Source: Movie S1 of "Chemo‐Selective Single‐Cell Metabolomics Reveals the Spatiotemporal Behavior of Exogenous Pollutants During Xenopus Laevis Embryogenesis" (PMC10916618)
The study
The authors draw small samples from single oocytes and from the anterior or posterior part of living tailbud-stage Xenopus laevis embryos with a glass micropipette coated inside with boronic acid, which binds cis-diol metabolites, and analyse them by mass spectrometry.

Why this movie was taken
It is one of two movies (S1 and S2) recording spatial sampling in embryos on the home-built platform. It shows one dejellied tailbud-stage embryo in a single colour view, probably from the handheld digital camera used to monitor sampling. No genotype change, dye or fluorescent marker is described; colours are ordinary reflected light. The micropipette tip is about 20 µm wide, is moved by a three-axis manual micromanipulator, and by the protocol stays inserted for 15 s. Which part of the embryo is sampled in this movie is not stated. No clock, frame interval or scale bar is given.

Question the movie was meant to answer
How do the micropipette and the embryo behave during sampling of a chosen region, and does the embryo visibly change?

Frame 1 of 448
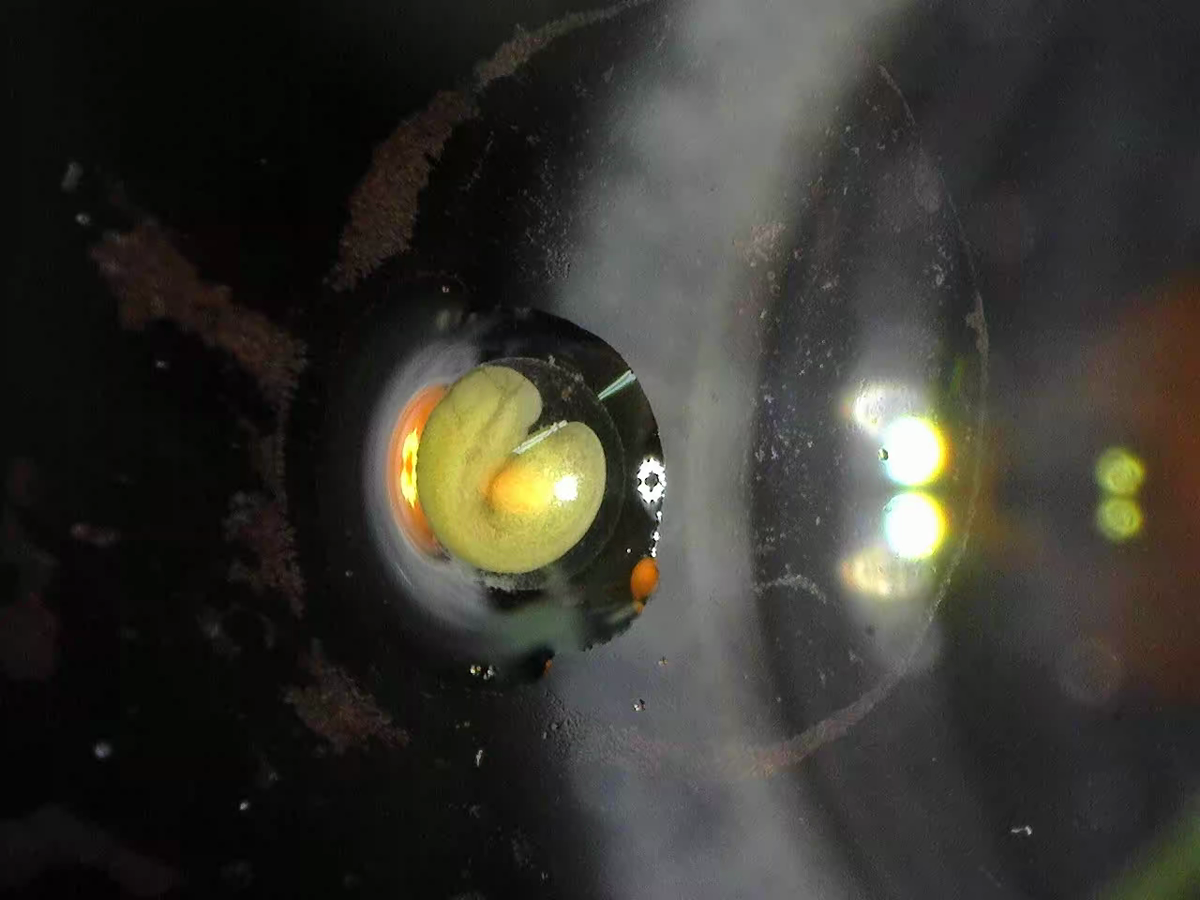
The system is a living tailbud-stage *Xenopus laevis* embryo, freed of its jelly but apparently still inside the thin, clear vitelline envelope, whose rim stands off from the body on the open side. The embryo curls into a C within it, bringing its two ends close together across a cleft. At this stage the neural tube has normally closed, head and tail are forming, and every cell still feeds on its own maternal yolk platelets. That yolk probably accounts for most of the opaque, yellowish body; the sparse dark pigment is notable, but no genotype is given. Grooves on one lobe suggest surface relief of head or axial tissue, though I cannot assign anterior and posterior with confidence.

The experiment asks whether a small sample can be drawn from one region so that its cis-diol metabolites bind the boronic acid inside the pipette, without visibly harming the embryo. The embryo sits in a small pool of fluid and no sampling pipette can be identified yet. A straight bright streak along the cleft could be mistaken for glass, but it breaks off over the envelope space and does not continue outside the fluid, so it is more likely a reflection. The body outline is smooth, with no obvious yolk leakage or collapse, so the embryo looks intact before sampling.

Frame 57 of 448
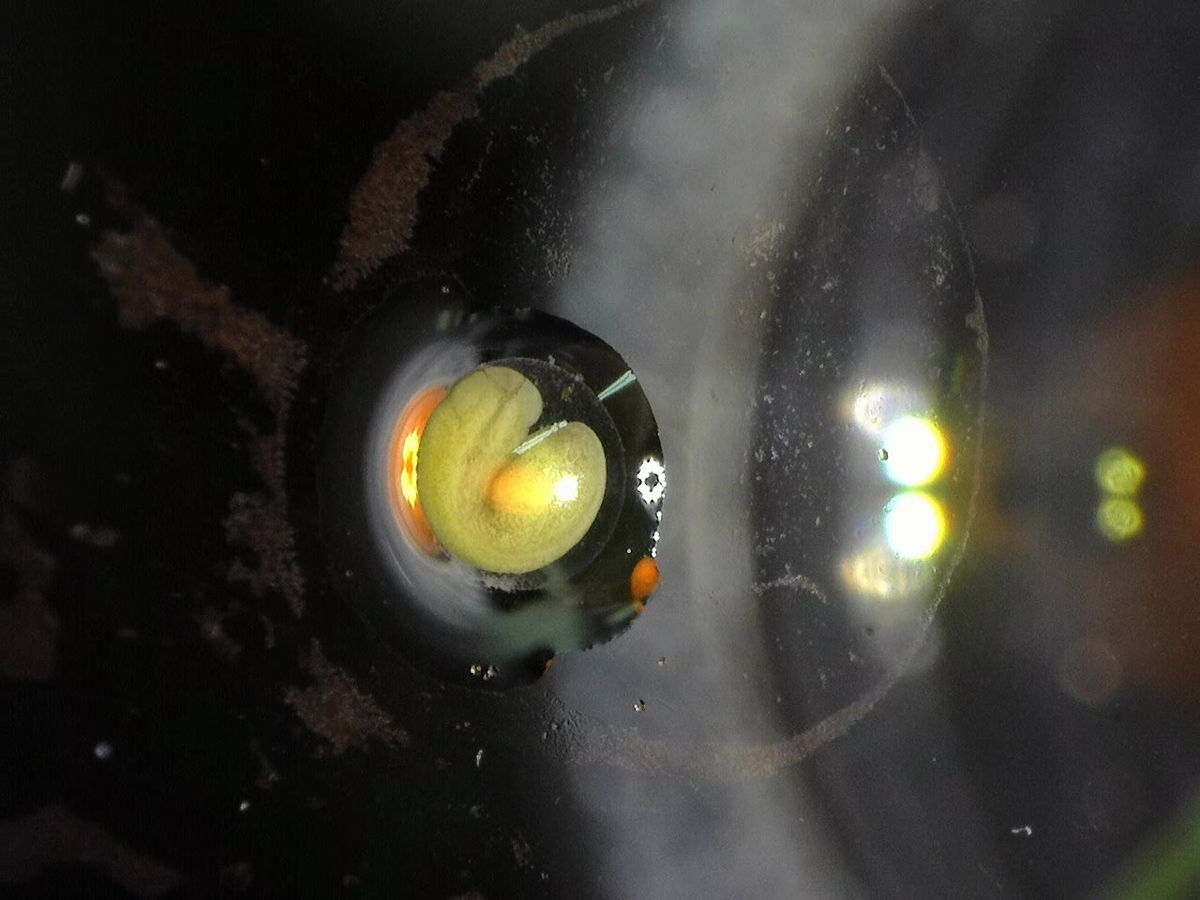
The embryo rests undisturbed: it holds its position and curled shape across this interval, and no sampling pipette is in view. This is therefore a pre-sampling baseline, not a hold after insertion. The body neither dimples nor leaks yolk, and no cytoplasm or extracellular fluid can yet have been taken up by the boronic acid coating.

The stillness says something about the embryo too. In other work, *Xenopus* embryos near this stage drift or rotate inside the envelope as epidermal cilia beat, and somewhat older ones flex without much prompting or when touched. Neither movement appears here; the skin texture shifts by well under one per cent of the body width, a creep that could be optical. The embryo may be resting against its support, held by the close-fitting envelope or too young to move; the interval may also be too short. Stillness alone does not show that it is healthy, but it gives a steady reference for what sampling changes.

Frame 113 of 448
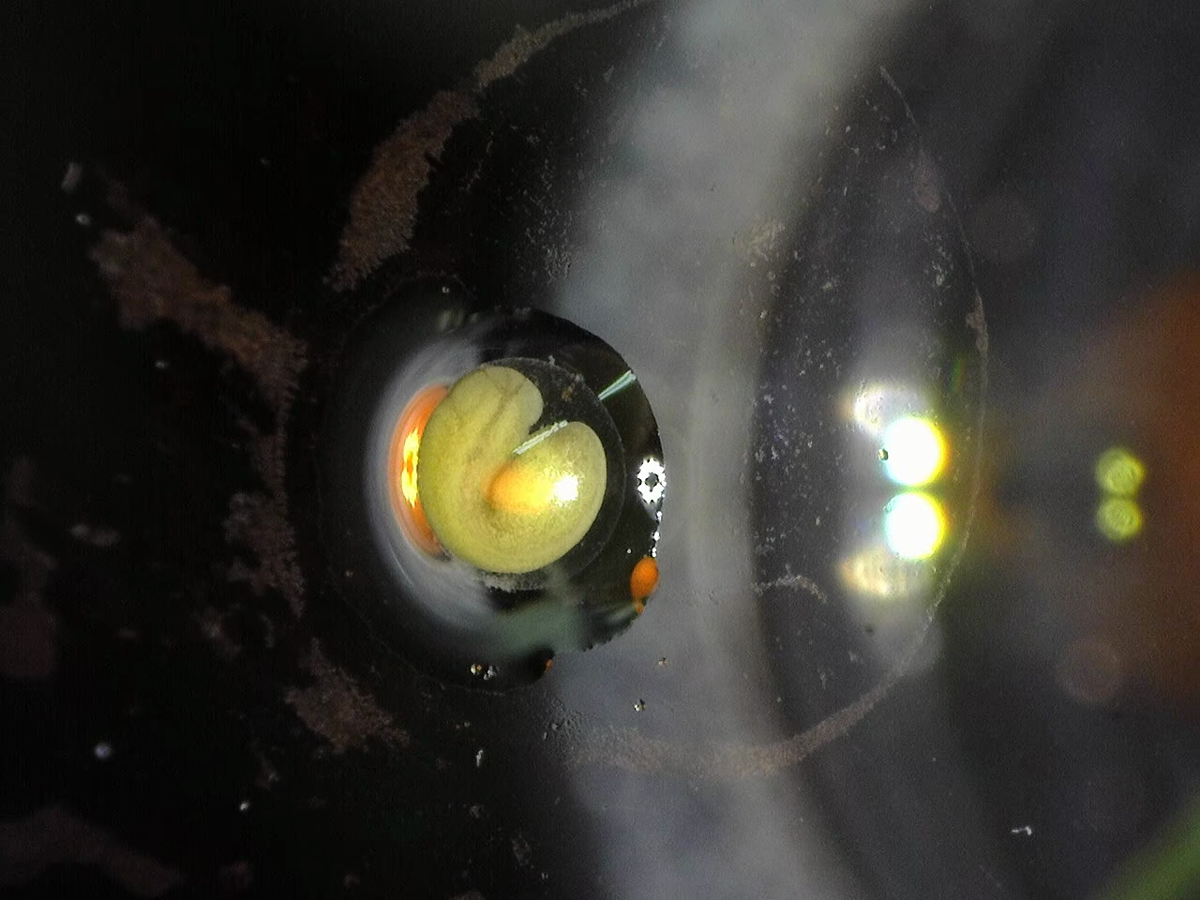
The embryo still shows no visible change: it keeps its C-shaped curl and smooth flank, and nothing has yet approached it. The envelope rim also still stands off from the body, so the fluid between envelope and embryo has not drained and the coat is probably intact before sampling.

This sets what a puncture would have to do. At about 20 µm, the pipette tip is close to the width of one embryonic cell, and the surrounding yolk-rich cells could press against the glass and limit leakage. In other work, *Xenopus* embryonic epithelium closes wounds with a contractile actin and myosin cable, taking minutes for wounds much larger than this tip (PMC3820245), and glass left in place would block closure. A breach could therefore show only as a brief deformation, or as a leak once glass is removed, and this quiet stretch is the reference for judging either.

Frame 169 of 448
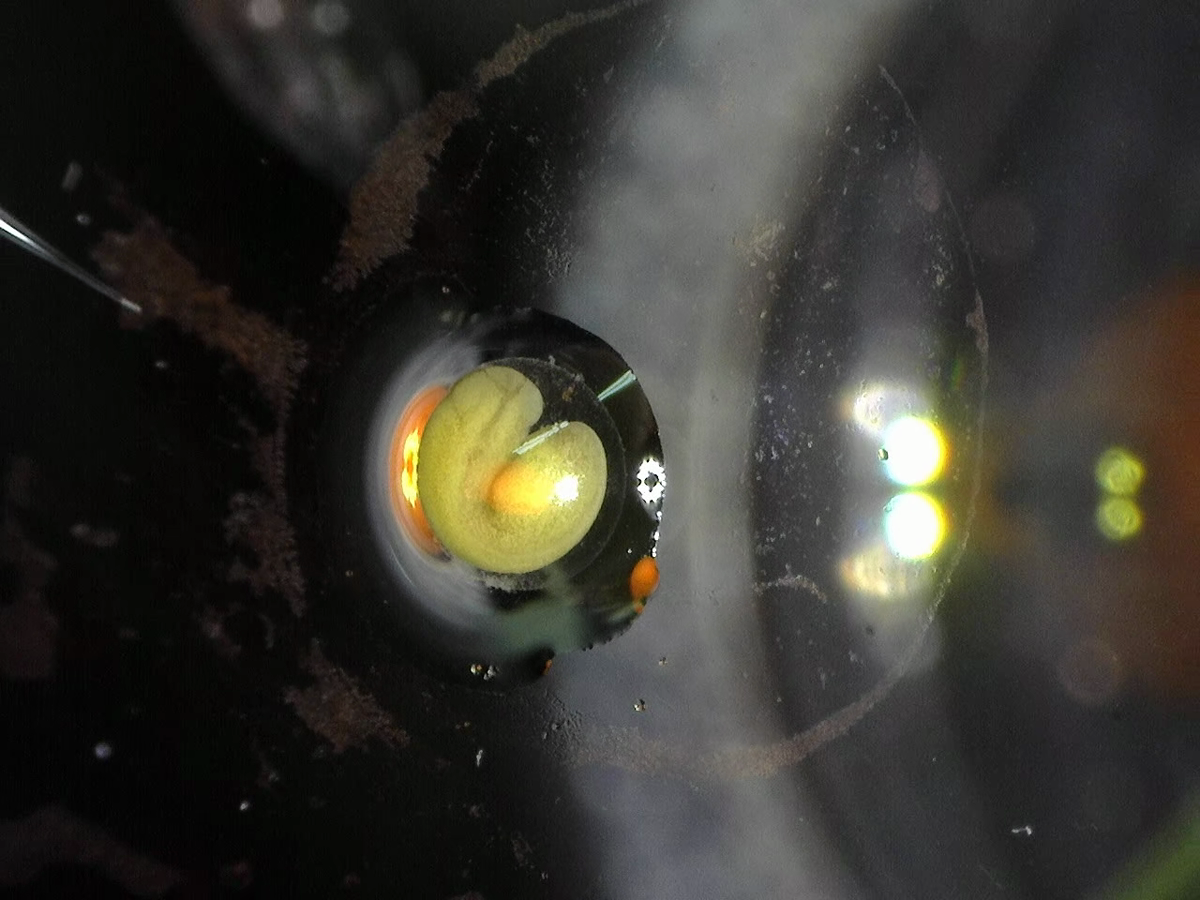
The embryo is still untouched as the sampling pipette comes into view late in this interval, a tapered glass shaft entering from the side of the embryo's outer, convex flank and stopping well short of the envelope. The embryo keeps its curl and smooth outline while the tip moves in at a steady pace, as expected with no contact.

If the approach continues along this line, the tip would meet the outer curve of the body. There it must cross the fluid surface, then the vitelline envelope, a tough glycoprotein coat, and then the thin embryonic epidermis before reaching yolk-rich cells. Dimpling at the envelope or flank would be the first sign of that resistance. Whether that flank is anterior or posterior remains unclear, so the region being sampled cannot yet be named.

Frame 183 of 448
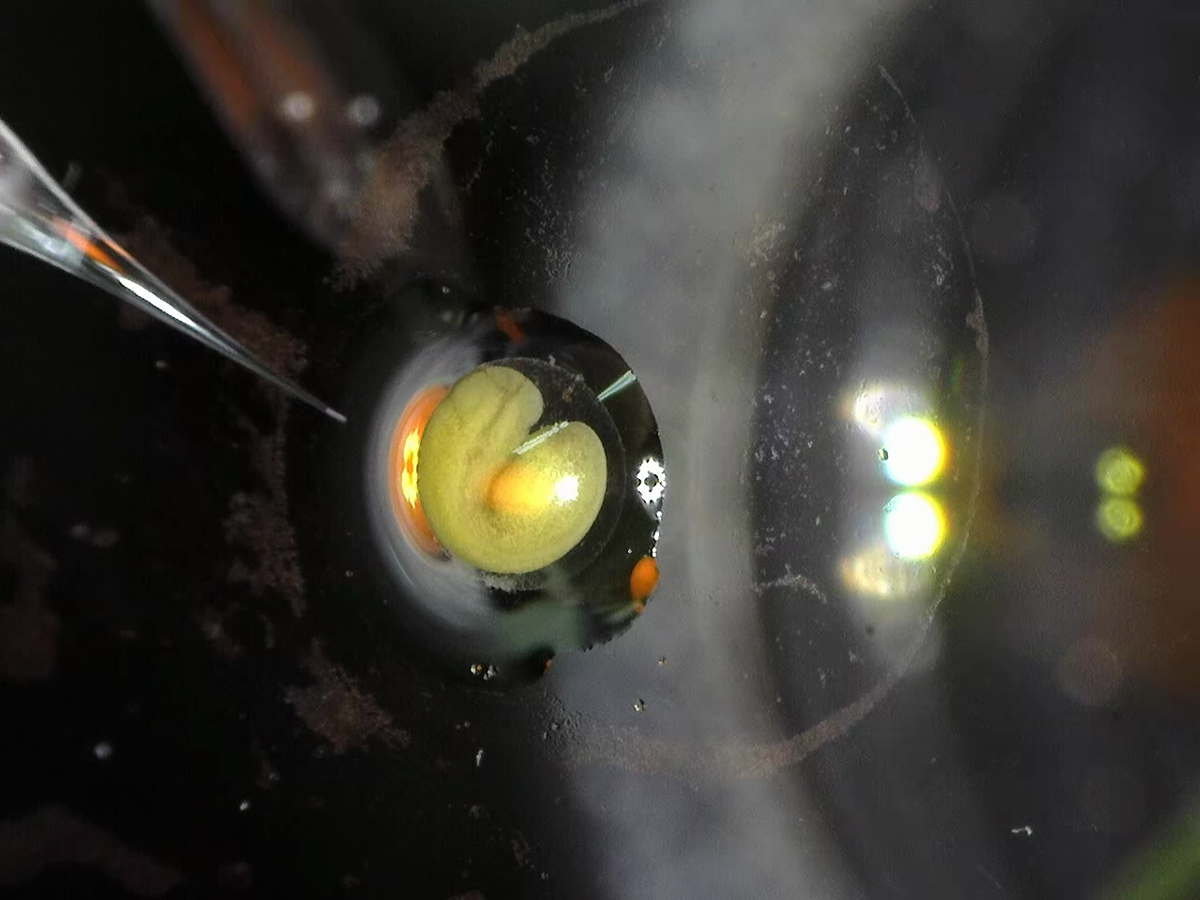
The embryo is still untouched, so its unchanged curl and smooth flank extend the pre-sampling baseline. The sampling pipette advances at a nearly constant rate, without visible hesitation, until its tip nears the fluid around the embryo on the convex side, with a gap remaining. A short pale section marks the very end of the tip; its length is about the distance the tip travels per frame, so it is probably motion smear of the glass end rather than fluid. This gives a reference for the pipette before it has touched anything wet.

No response would be expected yet. In other work, *Xenopus* tailbud embryos that are old enough sense touch through Rohon-Beard neurons in the dorsal spinal cord, whose endings reach the skin, and these need contact. The tint now inside the shaft is probably refracted surroundings, not embryo material, since the tip has not reached the body.

The tissue beneath the entry point will shape the sample: neural tube and somites differ in metabolism from yolky gut endoderm. I cannot tell which lies under this flank.

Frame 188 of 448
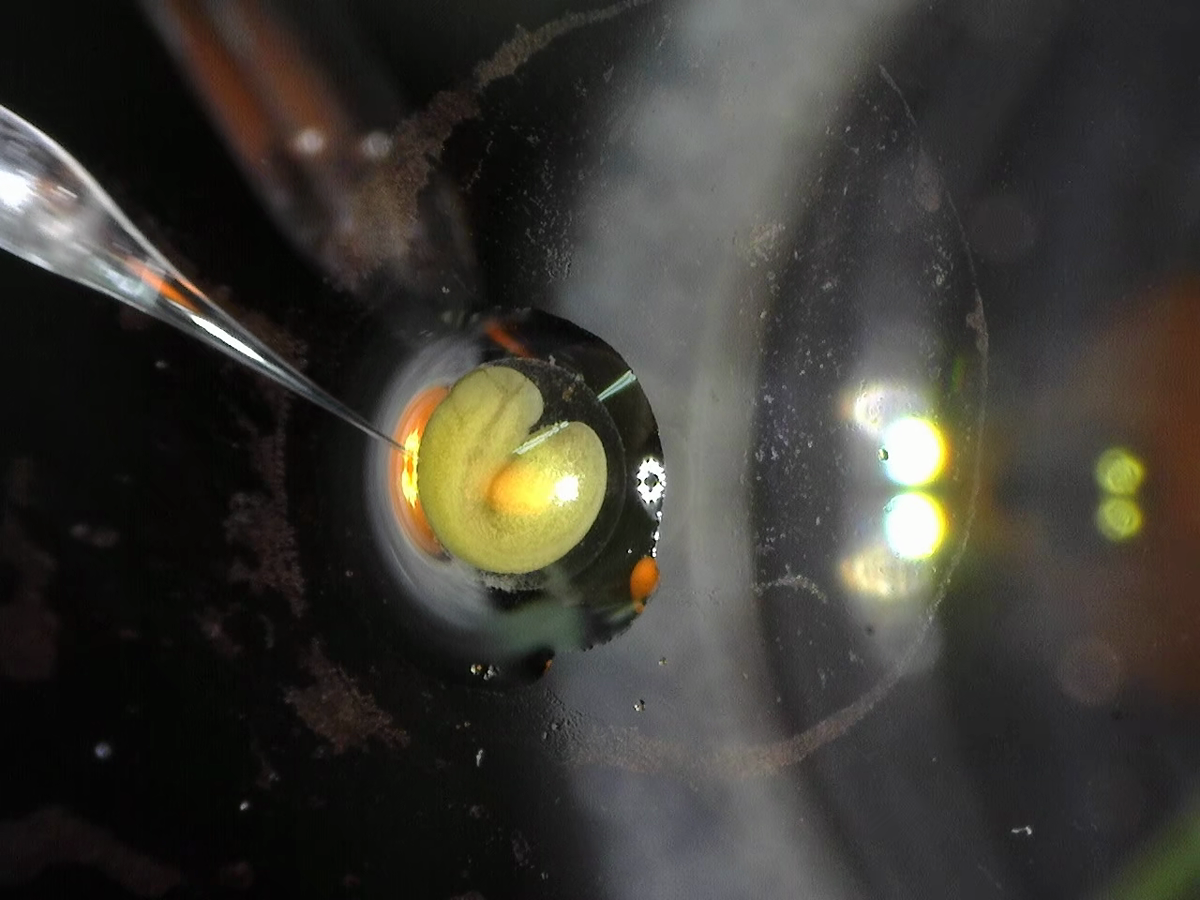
The embryo has still not visibly been touched or deformed, although the sampling pipette now reaches the edge of the fluid around it. The tip closes most of the remaining gap without slowing and ends over the bright rim just outside the convex flank. Curvature of the fluid surface makes depth unreliable here, so the tip could be in the fluid, above it or already against the envelope.

The flank shows no dimple, and the embryo neither shifts nor rolls. If the tip had pressed hard on the vitelline envelope, I would expect some displacement first, since in *Xenopus* this coat is toughened after fertilization by material released from the egg's cortical granules. The lack of it, together with the unchanged speed, favours a tip outside the envelope or only lightly touching it. Once wet, a fine glass tip could draw in some surrounding medium by capillarity, probably diluting any later tissue sample, but no uptake is visible.

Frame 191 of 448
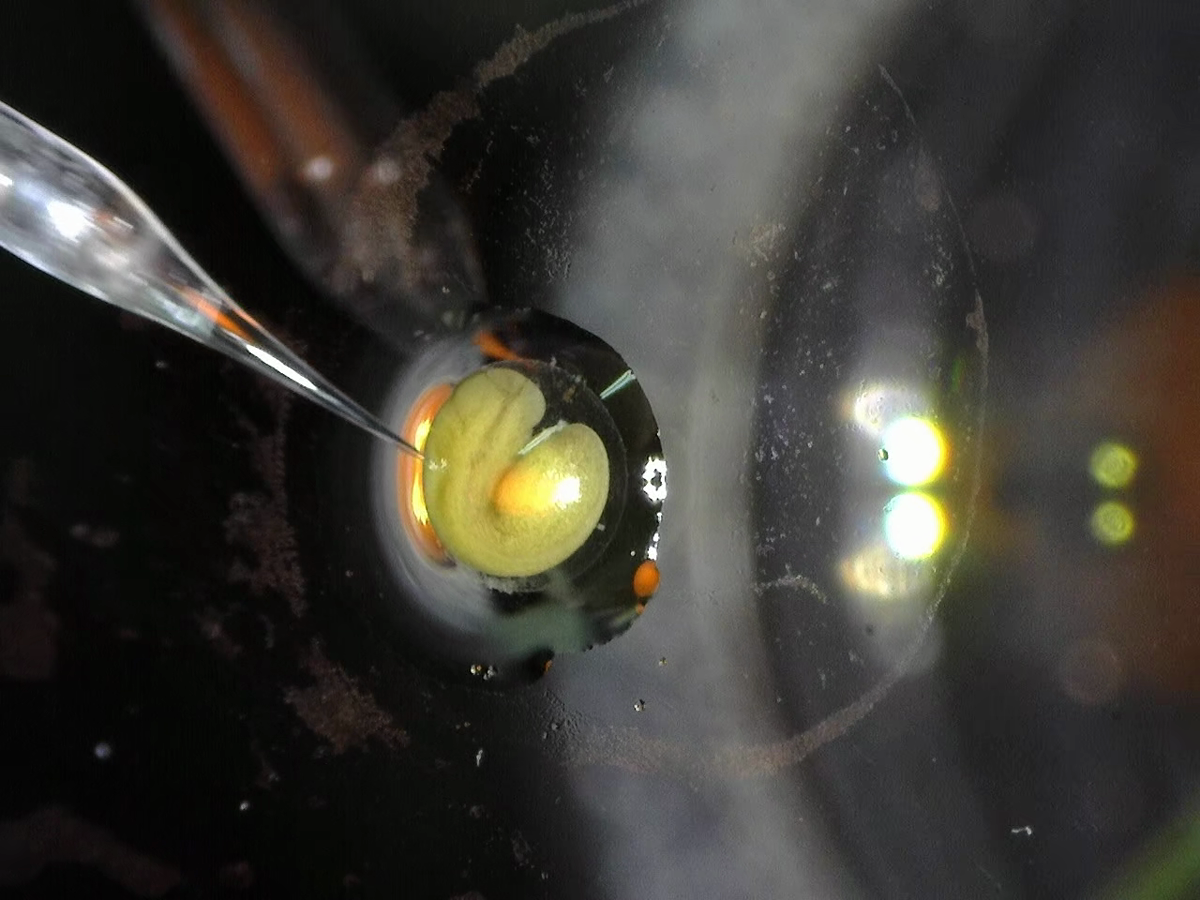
The embryo now probably takes its first load from the sampling pipette. The tip is seen for a moment over the convex flank; then it disappears at the body's edge while the shaft keeps advancing at the same speed, by about a fifth of the body's width. A glint appears just ahead of the visible glass, then breaks up, and the flank moves about two per cent of the body's width along the push, while the far lobe hardly moves. The body is therefore probably slightly compressed, though the fluid surface is disturbed at the same moment and refraction could produce part of this shift.

The tip travels much farther than the flank yields. That favours a tip passing through the envelope, and probably into opaque tissue, over one that simply pushes the whole body ahead of it. It could still slide over or beneath the body, hidden by the curved fluid surface, so puncture is not established. The glint is probably light from the distorted fluid surface or a dimpled envelope. No yolk escapes and the outline stays smooth. The curl keeps its shape, which fits passive displacement better than a muscular flexion.

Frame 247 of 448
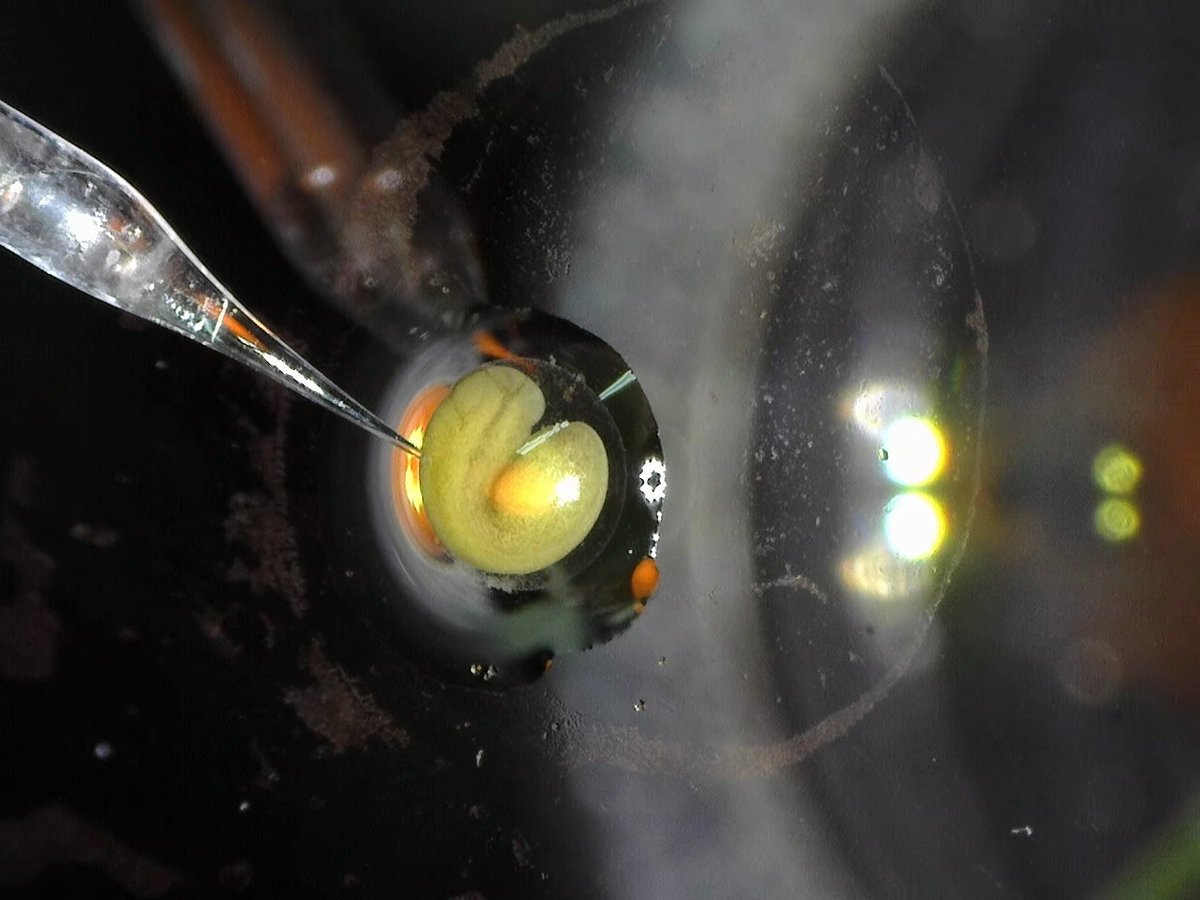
The embryo relaxes against a pipette that has probably entered it. The shaft makes one last short advance and then stops dead, and from that moment the flank eases back toward the glass, recovering about half or more of its displacement, quickly at first and then slowly. The shaft does not retreat while this happens, so the easing is not caused by a slight withdrawal. Envelope and epidermis would recoil like this if the tip had broken through, or if compressed tissue and fluid crept around a tip still pressing on the surface. The fluid surface settles over the same period and may account for part of the shift. The tip's end stays hidden and the glint over the skin shrinks and fades, so puncture is likely but unproven.

The embryo then keeps its curl and smooth outline, with no visible yolk leak or flexion. This may be the 15 s sampling hold, when fluid could enter by capillarity and cis-diols form reversible boronate esters with the coating. A sharp line crosses the shaft where it widens and stays put; it becomes visible just as the shaft stops moving, so earlier motion blur probably hid it and it need not be new fluid. Any tissue uptake is therefore unconfirmed.

